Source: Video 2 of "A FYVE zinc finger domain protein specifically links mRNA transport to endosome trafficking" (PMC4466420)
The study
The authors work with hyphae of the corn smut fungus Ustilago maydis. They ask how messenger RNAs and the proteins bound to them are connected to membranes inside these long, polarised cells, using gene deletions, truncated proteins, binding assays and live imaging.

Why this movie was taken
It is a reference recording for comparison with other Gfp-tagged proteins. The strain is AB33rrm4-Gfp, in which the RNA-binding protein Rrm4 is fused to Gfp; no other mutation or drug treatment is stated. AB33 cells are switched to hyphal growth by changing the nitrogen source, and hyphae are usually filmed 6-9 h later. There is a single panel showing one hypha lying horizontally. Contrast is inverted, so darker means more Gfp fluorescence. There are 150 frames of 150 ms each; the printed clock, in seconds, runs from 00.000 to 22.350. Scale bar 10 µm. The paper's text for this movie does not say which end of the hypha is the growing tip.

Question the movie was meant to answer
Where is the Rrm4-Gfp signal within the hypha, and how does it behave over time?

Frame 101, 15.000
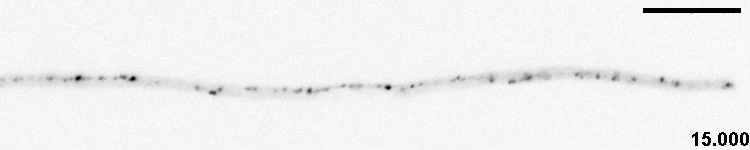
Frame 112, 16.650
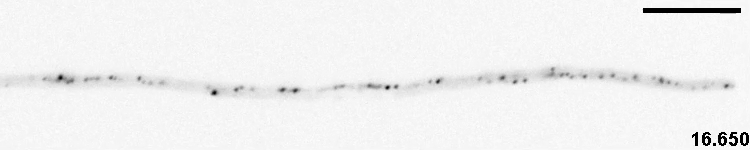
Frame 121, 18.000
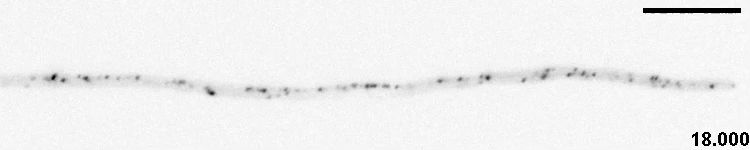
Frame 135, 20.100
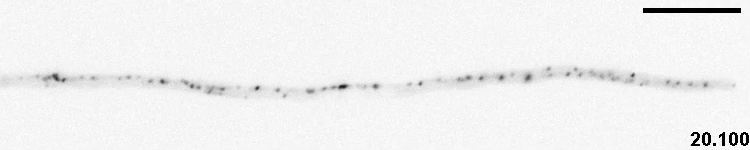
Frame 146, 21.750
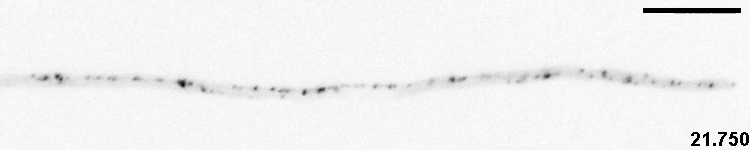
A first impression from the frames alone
One Rrm4 carrier group probably persists about 8 s: it forms, runs, slows, parks and then creeps back. Seen: a strong signal compacts by 14.55 s and recedes until about 16.5 s. It slows and then stays within about 1 µm until the movie ends, while other carriers keep passing. From about 19 s its position shifts by roughly half a micrometre the opposite way, far slower than normal runs of 1-2.5 µm/s. From 20.4 to 22.35 s it shows two or three parts at a similar oblique angle across the hypha. The notes cover the early phase but not the long halt. Inference: this could be a tethered assembly, clustered endosomes or a balanced motor tug-of-war rather than a chance overlap, because most other crowds loosen within about a second.

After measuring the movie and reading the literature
Bright Rrm4 carrier group slows, halts and reverses
In one normal corn smut hypha, a bright signal from RNA-carrying particles runs, slows over a few seconds, stops and drifts back a little, while other particles join, leave or pass; similar slow turns are printed in the paper's own kymographs.

In hyphae of Ustilago maydis, Rrm4 rides on endosomes that shuttle along microtubules. The first reader picked out one strong Rrm4-Gfp group far from the tip that seemed to run, slow, park and creep back. This report concerns that one event in one hypha.

The motion is real. In full-rate kymographs it is an unbroken bright ridge. It moves away from the tip at 1.6 µm/s, brakes to about 0.5 µm/s, stops at about 18.3-19 s, returns tipward about 0.65 µm, then stays put. The halt is shorter than described, since the group still creeps backwards until 18.3 s. The tip edge moved at most 0.6 px in the whole movie, so drift does not explain the return. Summed signal falls 15%, whole-hypha signal about 8%.

Whether it is one bound unit is undecided. By eye a core persists while carriers join at about frames 108, 117 and 134-137 and others leave. The same path placed elsewhere never matched its sustained brightness, in 0 of 22,365 overlapping placements. But simulated independent carriers, searched for their best smooth path, matched it in 0 of 20 movies with 45 carriers, 3 of 20 with 60 and 13 of 20 with 80. Measured spots number 39-48 per frame, which probably undercounts, and total signal fits 60 best. Chance crowding therefore remains possible.

Bright ridges lasting 4 s or more were found automatically in 2 of 4 other non-mutant movies, and also in the upa1-delta movie, so persistence alone is not diagnostic. By eye, slow or parked bright signals are in all four non-mutant movies.

The source paper plots this very track in Figure 4-figure supplement 1B. Five further wild-type Rrm4-Gfp kymographs include thick slow or turning lines, and two-colour kymographs show Rrm4 signals pausing and turning with FM4-64 and Yup1. I found no comment on braking or grouping in the text read.

The best reading is an ordinary pause and turn of a bright endosome or endosome cluster; the endosomal identity is inferred. Tug-of-war, tether and moving microtubule are untested. Pausing before turning is established for fungal endosomes, and kinesin-3/dynein vesicles pause before reversing in vitro. What remains new is the timing and apparent exchange in a single event, which is of low interest without labels for membrane, microtubules or members.

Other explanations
1. Unrelated carriers crowding by chance: 0.2 for the event. For: exchange by eye; 3 of 20 simulated movies at the best-matched total signal, 13 of 20 at a higher density. Against: 0 of 20 at the measured spot count; fixed-path null 0 of 22,365; conserved core signal.
2. One single large endosome rather than a cluster: included in the best explanation and not separable. For: compact at f96-133. Against: compaction from several spots f91-96 and parts at f136-150.
3. Motor tug-of-war as cause of the slow phase: plausible, untested.
4. Sliding or bending microtubule as contributor: about 0.1. For: a faint companion about 1 µm away turned tipward at a similar time. Against: spacing varies 6-12 px; another faint strand went the other way.
5. Fixed tether: poorly supported; nearly still only f123-128 and f138-150.
6. Aberrant Rrm4 accumulation off endosomes, as in upa1-delta: about 0.05. For: upa1-delta also gives long ridges. Against: those are jerky and corralled.
7. Drift, bleaching or splicing: under 0.03.

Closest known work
Nearest: PMC4466420 (opened; source). Same: this track is plotted, and pausing or turning Rrm4 signals are shown with endosome markers. What is left: timing of the braking and return, and apparent member exchange, in one event.
PMC4148197 (opened in part; review): fungal early endosomes turn by hopping between microtubules or binding dynein and usually pause before rebinding. Differs: single endosomes.
PMC5476193 (opened in part; modelling review): hopping or turning can prevent unwanted endosome clusters. Differs: theory.
PMC10662051 (opened in part): kinesin-3/dynein vesicles pause, elongate and reverse in vitro. Differs: single vesicles.
PMC3167862 (opened in part): mammalian endosomes change speed, rest, and some ride slowly moving microtubules. Differs: no groups.
PMC5415202 (opened in part): corralled Rrm4 movement in wild type and did2-delta. Differs: no group analysis in passages read.
PMC9249222 (opened in part): static Rrm4 in mutants. Differs: mutant condition.
PMC4895713 (opened in part): endosome-driven peroxisome diffusion. Differs: other organelles.
PMC9845747 (opened in part): review of endosome stop-and-go and tug-of-war models.

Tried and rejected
- First crop missed the hypha; replaced by montages.
- First overlap simulation gave P of 0.7 to 1.0 for chance, but let the path hop 0.4 µm either way each frame; discarded as too permissive.
- Smooth-path simulation: outcome depends on assumed carrier number: 0/20, 3/20, 13/20 movies at 45, 60, 80; against a firm claim of a bound group.
- Translated/mirrored path test: 0 of 22,365, but overlapping and post hoc.
- Global registration for drift confounded by carriers; tip edge used.
- Companion co-movement: suggestive only.
- Ridge census negative in Videos 1 and 13, and positive in mutant Video 17, so it does not define a wild-type-specific class.
- Video 13 channel correlation 0.43 and insensitive to shift (overlay text included); not used.

